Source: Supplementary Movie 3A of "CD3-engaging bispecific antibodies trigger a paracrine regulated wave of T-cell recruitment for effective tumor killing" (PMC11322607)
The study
The authors print tumoroids of HER2+ BT474 human breast cancer cells into collagen gel, add healthy-donor human T cells with bispecific antibodies (one arm binds CD3 on T cells, the other HER2 on tumor cells), and image T-cell behaviour and tumor cell death.

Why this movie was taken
To follow T cells at high time resolution around the time of their first contact with the tumoroid. Antibody: CD3wtxHER2-169 (high-affinity CD3 arm; HER2 arm binding a membrane-proximal epitope), 1 µg/mL. T cells were added to one side of a sloped gel, away from the tumoroid. Blue, Hoechst (tumor nuclei); green, CellTracker CMFDA (T cells); red, propidium iodide (dead cells; may look magenta over blue). Left panel appears to be the merge, right panel green only. Single confocal section through the tumoroid center, stated as 1 frame per min for 8 h from 36 h after T-cell and antibody addition; the file has 346 frames, fewer than expected. No clock seen in the supplied frames; scale bar length not stated for the movie. A red arrow, if seen, is an annotation.

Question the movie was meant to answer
How do T cells move and distribute at and around the tumoroid over these hours, and does tumor cell death signal change?

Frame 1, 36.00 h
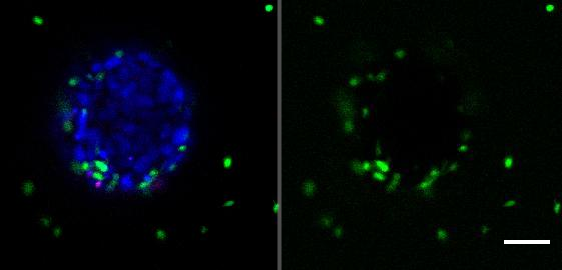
The tumoroid is a compact ball of HER2+ BT474 cells in collagen, and by 36 h CellTracker-labelled T cells have already reached it and are gathering at its surface. T cells crawl through collagen amoeboid-fashion, without needing antigen. On contact, the bispecific links CD3 on the T cell to HER2 on the tumor cell, substituting for normal peptide–MHC recognition. In other work, such bridging forms a cytolytic synapse, with perforin and granzyme release, and activated T cells secrete chemokines that can recruit more. The high-affinity CD3 arm and membrane-proximal HER2 epitope probably favour strong, close engagement. The movie tests whether T cells stay, accumulate or infiltrate, and whether death follows.

At present, T cells are unevenly distributed: the densest cluster lies along one part of the rim, a few are embedded just among the outer tumor nuclei, and the core has essentially none. Others remain scattered in the gel, some elongated as if migrating. Most tumor nuclei exclude propidium iodide; the few positive spots lie mainly beside the T-cell cluster, consistent with early local killing, though dying T cells or earlier spontaneous death could also explain them. The core's weaker Hoechst signal may only reflect limited dye or light penetration.

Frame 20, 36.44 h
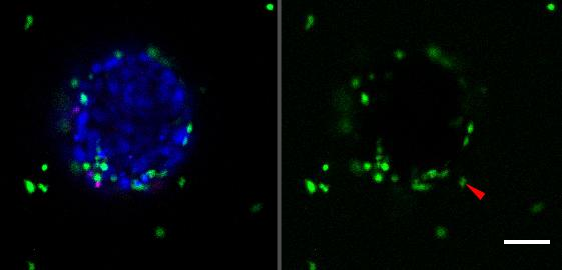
T cells at the rim are behaving in two ways: the dense cluster stays in place while changing shape, whereas neighbours along the adjoining edge keep crawling, one briefly drawn out into a thin strand along the tumoroid surface. Prolonged contact in the cluster fits bispecific-mediated adhesion, which in other work acts as a stop signal, but crowding could also hold cells there. The motile ones probably have not formed stable synapses.

Recruitment continues: the arrowed T cell changes from round to elongated and crosses several cell lengths of collagen in about 13 minutes, ending just outside the rim. That is ordinary amoeboid speed, and one track cannot separate chemokine guidance from a random walk. Other gel T cells come and go, partly by leaving the optical section.

A small propidium iodide-positive spot appears on the flank beside T cells and persists, joining the lasting one at the cluster. This suggests a new local death, of tumor or T cell, though it could have drifted into plane. The core remains free of T cells.

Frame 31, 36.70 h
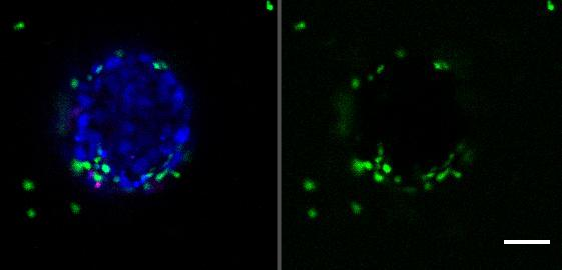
T cells are now gathering by crawling along the tumoroid surface as well as arriving from the gel. One T cell elongates and follows the outer tumor nuclei down the left flank over about 15 minutes, apparently ending in the dense cluster, while two on the opposite flank move down the edge toward the lower-right group. The tumor–collagen interface probably guides them as a track. Their convergence on occupied sites could reflect chemokines from engaged T cells, but a few tracks cannot rule out chance or confinement to the surface.

The arrowed T cell reaches the rim and then makes only small movements there while changing shape. That slowing fits the start of bispecific-mediated engagement, although no synapse is resolved. The cluster's core members hold position, whereas the flank cells keep moving despite apparent tumor contact, so contact alone does not arrest every T cell.

Propidium iodide signal beside the cluster persists without a clear new death, and T cells remain confined to the periphery.

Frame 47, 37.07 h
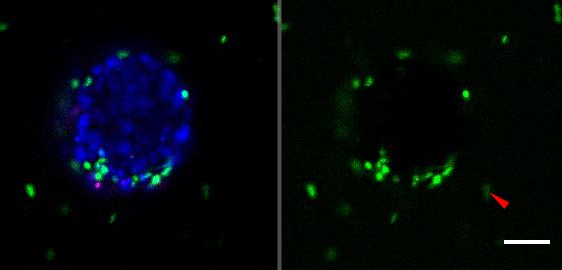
T cells on the lower-right flank are drawing together into a second rim cluster. Over about 22 minutes the loosely strung cells shorten into a compact group, while individual members still elongate and swap places. The cells are probably making repeated contacts with HER2+ cells and one another without fully arresting, unlike the lower-left cluster, which keeps its position. Chemokines from engaged cells could reinforce this, but collisions along a shared surface would look similar.

Recruitment continues. A newly arrowed T cell crosses the gel toward the tumoroid, pauses for a few minutes, then moves again and ends, dim, just short of the rim; a neighbour enters the plane without making that approach. Such stop-and-go movement is typical of T cells in collagen. Another T cell comes into focus on the right flank, elongated and then rounded, consistent with early engagement, whereas the upper-right T cell seen earlier has left the site or plane.

Propidium iodide signal persists beside the left cluster without a clear new death, and the core stays free of T cells.

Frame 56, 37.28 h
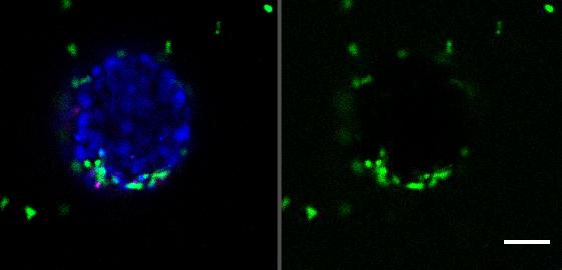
T-cell engagement at the rim looks reversible for some cells. The T cell on the right flank stays round and nearly stationary for several minutes, puts out a brief protrusion, then elongates and fades to a thin streak along the edge. My earlier reading of early engagement there should be softened: it paused but did not arrest stably, probably scanning before crawling on or out of the plane.

The lower-right group also remains dynamic. At least one member stretches up the flank while others bunch together, then elongate along the surface toward the left cluster, which holds its position. Repeated short contacts would produce this exchange, although crowding could contribute.

The arrowed T cell fades as it reaches the rim, so its fate is uncertain. Another gel T cell appears above the tumoroid and moves closer, while others pass without approaching. Propidium iodide persists beside the left cluster. Around the lower-right group it begins to rise from its previously steady level, by about a quarter, which could be the start of local death among the crowded T cells or a dead body shifting into the plane. The core stays free of T cells.

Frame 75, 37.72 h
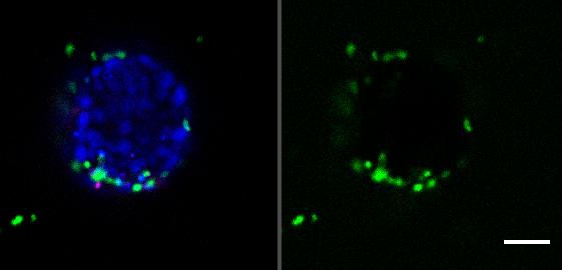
T cells are starting to gather at a third site, the upper rim, while those on the lower rim reorganise. One gel T cell, nearly stationary for several minutes, then moves several cell lengths to the upper surface. It lines up with others there, including one that had already held its place. Arrivals at separate sites fit the whole HER2+ surface offering bispecific targets. Chemokine guidance is not uniform, however: below the tumoroid, one T cell edges closer and then turns back, and a neighbour also moves away.

The lower-left T cells pack into a tighter knot, keeping one narrow projection between the outer tumor nuclei, which suggests sustained adhesion and probing. The lower-right T cells still stretch, round up and separate, as expected of short contacts.

One T cell briefly appears among tumor nuclei inside the lower rim, so "T cells confined to the periphery" needs softening; it probably crossed the optical section, and lasting infiltration is not shown. Propidium iodide persists beside the left cluster. Around the lower-right group the signal flickers as T cells pass over it but keeps rising on average, so one or more cells have probably died there; whether they are tumor or T cells is unresolved.

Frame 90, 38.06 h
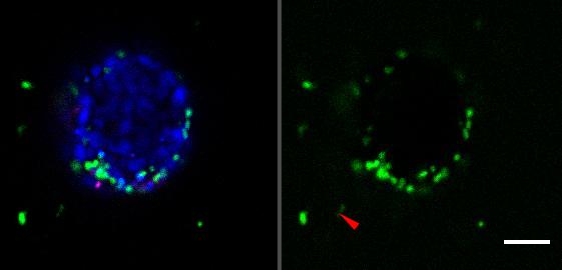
T cells are redistributing around the tumoroid surface rather than settling where they first gather. The upper-rim group I described as starting a third site breaks up within minutes: one member crawls down the left flank, stretching among the outer nuclei before it is lost, while the T cell that had held its place there before the others came still does. Meanwhile, the lower-right group loosens, with thin, elongated cells strung up the edge, and the right flank goes from one T cell to a row of three. They probably crawled there from below, though entry from another plane is possible. Such traffic suggests contacts with HER2+ cells that are often too brief or weak to arrest migration.

The lower-left cluster still holds, and its inward projection lengthens, then shortens, consistent with probing between tumor cells without lasting entry.

Attraction from the gel remains inconsistent: two T cells move away, while the newly arrowed one elongates and advances only slightly. Propidium iodide at the first spot beside the left cluster is unchanged, but on the outer edge of the lower-right group it roughly doubles, favouring a local death where T cells have been exchanging contacts. The core remains free of T cells.

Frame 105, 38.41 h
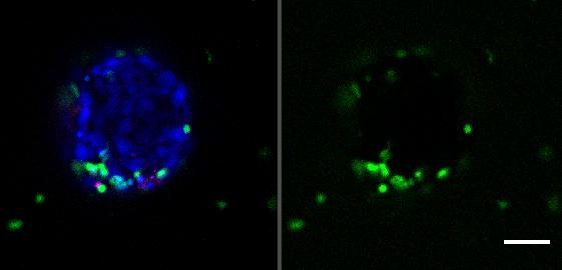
T cells keep meeting the lower-left rim, but the recruit and the cell that arrests there are probably different cells. The arrowed T cell elongates as it crosses the collagen, rounds and slows just short of the rim, then fades from the section at about 38.25 h. As it fades, a second T cell already beside it comes into focus, and both are visible together for a few minutes. This neighbour becomes the bright, round cell that sits against the cluster beside the lasting propidium iodide spot and holds there for about 7 minutes. Its rounding and arrest fit bispecific-mediated engagement. The spot predates it, so this cell did not cause that death; in other work cytotoxic T cells can stay engaged with a target's dead body (PMC8410835).

Elsewhere, contacts remain selective. The right-flank row shrinks to one rounded T cell that stays put for over 10 minutes, while its companions move off or leave the plane. T cells on the upper-left flank gather briefly, then disperse. The lower-right T cells thin out as others bunch nearer the left cluster, whose inward projection persists without advancing into the core.

Propidium iodide around the lower-right group now reaches about twice its starting level as a continuous patch, so death there is real, of unresolved cell type.

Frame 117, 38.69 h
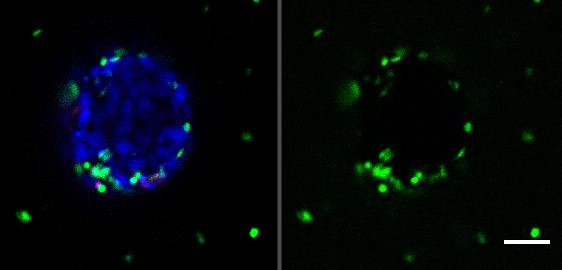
T cells keep sorting into arrested and crawling cells on the same tumoroid surface. The recent arrival beside the lasting propidium iodide spot stays round and fixed throughout, as does the right-flank T cell, consistent with stable bispecific-mediated engagement. Yet a thin T cell apparently climbs that flank, passes the arrested one and continues toward the upper right. Probably not every T cell that meets HER2+ cells receives enough CD3 signal to stop.

T cells also crawl from the upper-left flank to regroup at the upper rim, with dimmer cells just inside the outer nuclei. In the lower-left cluster, the inward "projection" rounds into a compact body largely separate from its neighbours, so it is probably a T cell lodged between outer tumor cells rather than only a protrusion.

Gel movement is mixed: one T cell approaches from the right while another moves outward, then rounds up. Propidium iodide around the lower-right group is present throughout at about twice its level during the first hour, then levels off, as expected if a limited number of cells died during the earlier crowding and no new ones follow.

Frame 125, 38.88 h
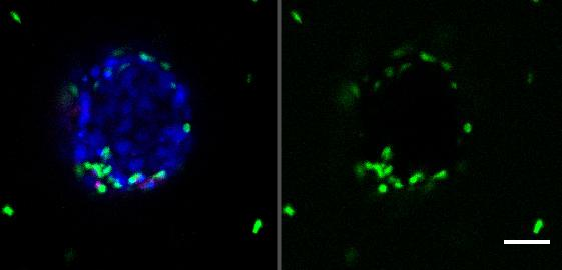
T cells keep circulating over the tumoroid surface while the established contacts hold. On the right flank, a T cell climbs the edge, meets the arrested cell and lies against it for a few minutes, just above it, before only one rounded cell remains at that site. The climber probably crawled past or left the plane, though the two could have exchanged places, so an occupied contact site does not reliably hold a newcomer. Over the top, T cells from the upper-left group stretch along the outer nuclei and end as a pair on the upper-right rim within about 11 minutes, again dispersing a temporary gathering.

The lower-left cluster spreads into a branched chain while its inner cell and the round cell beside the propidium iodide spot stay put, so anchored T cells coexist with neighbours that still change shape.

No new recruit from the gel is evident: T cells at lower left, upper left and below move away, arguing against uniform attraction. Propidium iodide at both lower sites persists without clear increase, and the core stays empty.

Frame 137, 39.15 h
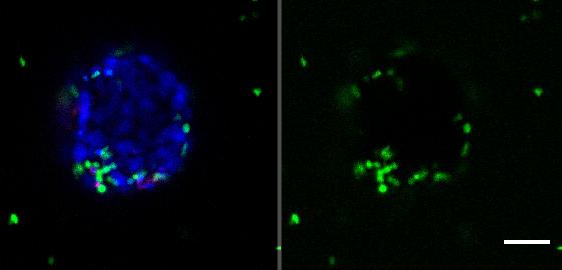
T cells on the rim can turn back as well as circulate, while the anchored ones hold. The temporary upper-right pair separates. One T cell apparently crawls back over the top, where it meets a T cell held among the outer nuclei; from that meeting point one cell goes on to the upper-left flank and, in the last few frames, another dim one stretches inward past the outer nuclei. Another moves down the right flank and lies against the arrested cell, and within minutes an elongated cell emerges below it. Surface traffic therefore has no fixed direction, although overlapping cells leave identities uncertain. It argues for scanning along the tumor–collagen interface rather than steady attraction to one site.

In the lower-left cluster, T cells pull into a more open, branched arrangement. The inner cell stretches toward the core and shortens again, so it keeps probing without advancing. The second small propidium iodide spot there, faintly visible between cluster members since the start, now brightens. It is therefore an older damaged cell rather than a sudden new death, either losing more membrane integrity or being uncovered as the T cells shift.

No gel T cell reaches the rim; one at lower right rounds, then crawls away.

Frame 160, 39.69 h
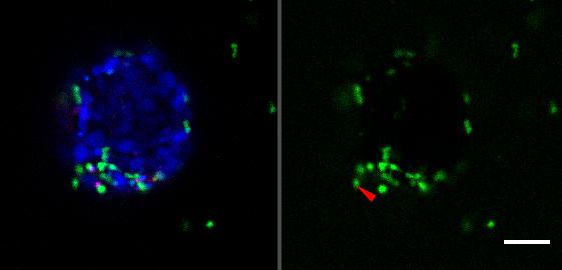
A T cell now infiltrates the tumoroid. From the upper outer nuclei, a dim, elongated cell moves steadily inward and reaches the central nuclei by about 39.3 h, covering more than a third of the tumoroid's radius in about 10 minutes. It then stays near that site, bending and shortening, dimming at times as it leaves focus. That speed and shape fit a live T cell squeezing between tumor cells, so the core is no longer empty. Once there it stops advancing, perhaps because it engages HER2+ cells or meets tighter packing.

Recruitment to the lower-left T cells also resumes. The arrowed cell enters the section faintly below the tumoroid, brightens with little movement for several minutes, then quickly covers the remaining distance and lies beside the group's outer member; engagement is not yet clear. The clustered T cells shift upward from the round cell beside the first propidium iodide spot, which stays fixed although now isolated, so crowding does not hold it there. On the right flank, another T cell climbs to the arrested one and a separate cell soon appears above, a further probable pass. By the end a second T cell joins the long-held one at the upper rim.

The second propidium iodide spot brightens further, favouring a real dead or dying cell, of unknown type.

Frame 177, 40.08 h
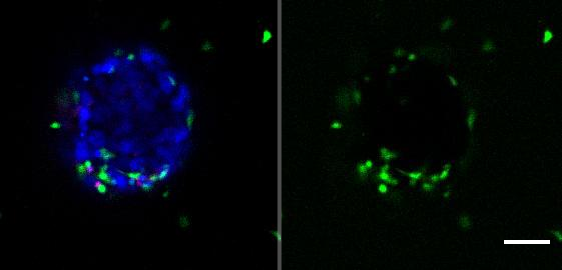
A long-held contact on the right flank now appears to end. The T cell I described as stably arrested there is joined by others from below; the group then stretches out along the edge within a few minutes, leaving one dim, elongated cell. Even contacts lasting well over an hour may thus be reversible, although swapped identities or a shift out of plane remain possible. By contrast, the round T cell beside the first propidium iodide spot does not move. It could be synapse-bound, but such fixed roundness would also fit an unhealthy cell.

The arrowed recruit elongates, rounds up, then becomes indistinguishable from the lower-left cluster's blurred edge, so its engagement stays unproven. Lower-right T cells rearrange, one trailing a thin tail toward that cluster, as crawling cells do.

The dim central T cell persists for most of the interval, then fades, so lasting infiltration is not established. Propidium iodide recurs near the lower-right group and persists at left without a clear overall rise.

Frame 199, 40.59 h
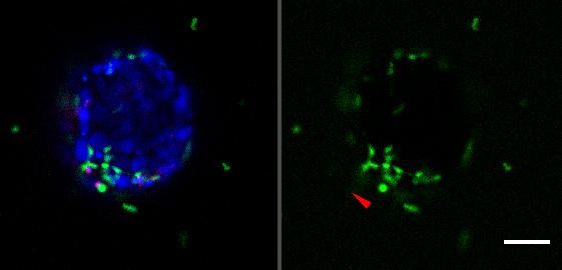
T cells in the lower clusters are reshaping around the outer tumor cells more than they are going deeper. At about 40.34 h several curve into arcs, one group apparently encircling a tumor nucleus, then open out within about 5 minutes. By the end, the lower-left cells are branched, with two slender arms between outer nuclei. This fits actin-driven probing of HER2+ surfaces, but the brief wrapping does not show a killing synapse. The round cell beside the first propidium iodide spot takes no part.

The central T cell that I said had faded returns near the same site by 40.24 h, alternately compact and elongated. Its earlier loss was therefore probably a focus change, which strengthens the case for limited infiltration by a live cell.

The arrowed T cell hovers dimly outside the lower-left rim and nearly disappears, without visible contact. Right-flank cells spread up the edge, then mostly vanish, so traffic there continues. The first propidium iodide spot is steady, but the second lower-left spot becomes its brightest yet while T cells drape over it. Continued damage by these T cells would explain this, as would the dead cell being pushed into focus.

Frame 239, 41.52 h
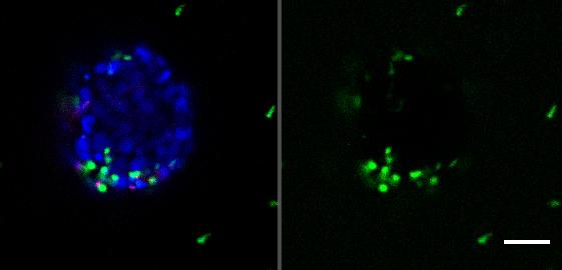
T cells at the lower rim connect, separate and finally round up without dispersing from the tumoroid. The arrowed cell appears beside the fixed round cell at the edge of the lower-left cluster at about 40.75 h, then merges with its neighbours, so recruitment now looks probable although engagement is unproven. One T cell stretches up the left flank on a long, thin tail before fading. At 41.22 h cells briefly bridge the two lower groups, and by the end many are compact and separate. Rounding could mark stronger bispecific-mediated engagement, but it may be another pause between crawls.

The inner cells hold their depth, and the central T cell persists, dim at the end, supporting limited infiltration. Right-flank cells come and go, while gel T cells, possibly including one crawler, pass on that side without joining.

The first propidium iodide spot is steady, while the second blurs, shifts outward and dims, so that dead cell is probably being displaced out of the section. Below the lower-right group a compact spot forms from about 41.0 h and lasts, favouring a new dead cell. Within the group one CellTracker-labelled body also carries propidium iodide throughout: a dying T cell, or a T cell pressed against a dead one. Deaths here therefore need not all be tumor cells.

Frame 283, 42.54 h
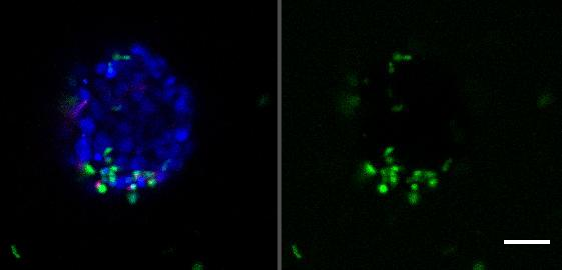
T cells on the lower rim resume crawling and exchanging contacts, so the rounding I raised as possibly stronger engagement was mostly a pause. Within about 10 minutes several elongate, and at 42.03–42.19 h they stretch thin processes between the two lower groups before separating again. The round cell beside the first propidium iodide spot still does not move.

Recruitment is seen directly: a T cell enters below the tumoroid at about 42.28 h, pauses, points a fine process toward it and crawls to the rim within about 12 minutes, where it lies against the surface at the end.

The upper-rim T cells hold their positions for the hour. This is not new stability: one has kept its site since 36.00 h and its neighbour has stayed for more than 2 h, although passing cells gathered and dispersed around them. Firm bispecific-mediated contact would explain this, though loss of motility could too. The central T cell persists and changes shape without clear advance.

Propidium iodide remains at both lower sites and strengthens slightly as a streak on the left flank. A faint signal among the upper interior nuclei is now about twice its starting level, with no T cell beside it in this plane. Death is rising slowly at separate sites.

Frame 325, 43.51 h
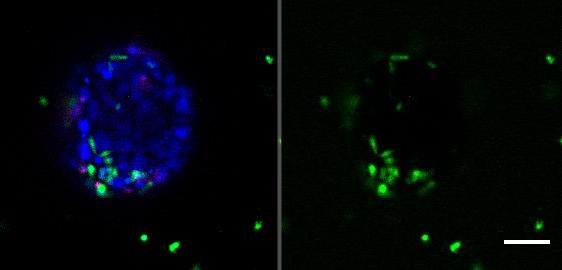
T cells keep probing the lower-left flank while death signal appears at the top of the tumoroid. One sends a thin extension just inside the outer nuclei at 43.03 h, shortens, briefly moves its body up at about 43.28 h, then drops back and extends again, so it is probing at one depth rather than steadily entering. The fixed round cell still does not move.

The recruit at the lower rim crawls along it and is gone by 42.70 h. Another T cell reaches that rim at 43.35 h and crawls to lie beneath the fixed round cell. Both contacts are migratory. The central T cell persists.

Propidium iodide in the upper interior more than doubles. From about 43.2 h a Hoechst-stained nucleus on the upper rim also takes it up, so a tumor cell is probably dying there. It lies about one cell from the T cells long held at the upper rim, and another T cell crosses close by just as the signal begins. By 43.5 h one lies between the two sites. Killing is plausible; in other solid tumors death lagged T-cell binding by 1.8 h on average (PMC8410835), which favours the long-held cells over the passer-by. Spontaneous death is less likely, since background death was negligible in this tumoroid model (PMC11967296), but neither cause is shown.

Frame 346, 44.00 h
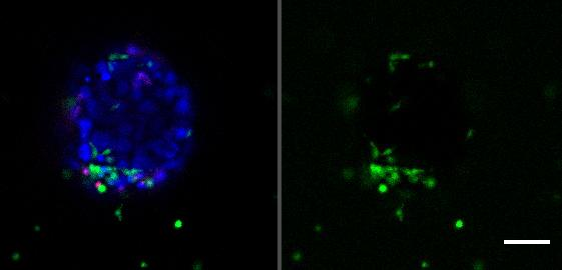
T cells are still sampling the tumoroid surface at the end, while the upper deaths grow. The T cell beneath the fixed round cell draws just off the rim, returns, crawls along it toward the lower-right group, then turns out into the collagen and ends there with fine processes. It can be followed throughout: it touched, scanned and left without arresting. Two T cells on the left flank at 43.74 h are equally brief. The lower-left flank cell shortens, re-extends and shortens again at the same depth, while the upper-rim and central T cells persist.

Propidium iodide in the upper interior becomes a larger, lobed patch, the upper-rim nucleus brightens further and fainter signal extends along the adjoining rim. One T cell lies between the two sites, about a cell length from each, so these deaths do have T cells nearby, though no contact with the interior patch is resolved.

Over the 8 h, T cells stayed concentrated at the lower periphery with constant exchange, little net gain in this section and only limited infiltration. Propidium iodide more than doubled in area yet covers only about 4% of the section. In other solid tumors many brief T-cell contacts add up to lethal damage (PMC8410835), so the exchange seen here could precede wider killing, which this movie does not reach.

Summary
CellTracker-labelled T cells crawl through collagen and meet HER2+ tumor cells, where the bispecific can link CD3 to HER2. In other work, this link triggers synapse formation and granule-mediated killing.

At 36.00 h T cells already sat on the rim, most densely at lower left, with a second, looser group at lower right that drew together by about 37 h. Others crawled along the surface, gathering and dispersing at the upper rim and right flank. Some contacts were far longer: one upper-rim T cell held its site all through and a second joined it near 39.7 h; a round T cell lodged beside a lasting propidium iodide spot at about 38.3 h and stayed to the end; a right-flank contact lasted over an hour, then apparently ended by 40.08 h. At 39.1–39.3 h one T cell moved from the upper outer nuclei to the central nuclei and remained there. Propidium iodide doubled around the lower-right group between 37.1 and 38.4 h, then levelled off, and from about 42.5 h it rose in the upper interior and, from 43.2 h, in an upper-rim nucleus. T cells covered no more of the section at 44.00 h than at the start. Single-plane imaging leaves some identities and fates uncertain.

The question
Mostly answered for movement. T cells arrive by stop-and-go crawling, circulate along the surface in both directions and concentrate at the lower periphery, with limited entry (39.3 h). Movement toward the tumoroid is inconsistent: the arrowed recruits reach or approach the rim, but several gel T cells turn away. Engaged cytotoxic T cells can attract others with CCL3 and CCL4 (PMC7669268); nothing here reports chemokines. First contact is poorly covered because T cells are already there at the start, and elapsed times assume the 346 frames span 8 h evenly.

Death signal does change: propidium iodide-positive area more than doubles, to about 4% of the section, in steps at separate sites. Some of this is probably tumor cells, since the upper-rim signal fills a Hoechst-stained nucleus, but one lower-right body carries both CellTracker and propidium iodide. In the companion movie with the other HER2 arm, few T cells reach the tumoroid and the signal stays almost flat. In the same tumoroid model, T cells without bispecific, or bispecific alone, caused no death (PMC11967296). Both fit T-cell-dependent killing, but no killing event is resolved here and this movie has no antibody-free control.

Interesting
1. One round T cell stays fixed beside a propidium iodide spot for over 5 h while its neighbours rearrange. It arrived after that cell had died. It could be holding a dead target, as cytotoxic T cells do in other work (PMC8410835), or be unhealthy and immobile. The arrest is clear, its cause is not. Calcium and actin reporters with a T-cell death marker would distinguish these.

2. T cells crawl past arrested cells on the same surface. Individual T cells may differ in CD3 signalling, or HER2 access may vary locally. Brief contacts may still matter, since sublethal hits from several T cells can add up (PMC8410835). I am moderately confident, given uncertain identities. 3D tracking with a tumor-cell calcium reporter, HER2 staining and a non-binding bispecific would test this.

3. Late deaths appear at the top, away from the densest T cells. The upper-rim nucleus lies about one cell from T cells held there for hours, while the interior patch began with no T cell in this plane. Slow contact killing, IFNγ and TNFα acting at a distance, as shown in this tumoroid model (PMC11967296), or killing out of plane could each explain it. The signal is clear, its cause unknown. Volumetric imaging, tumoroids without T cells and cytokine blockade could separate these.

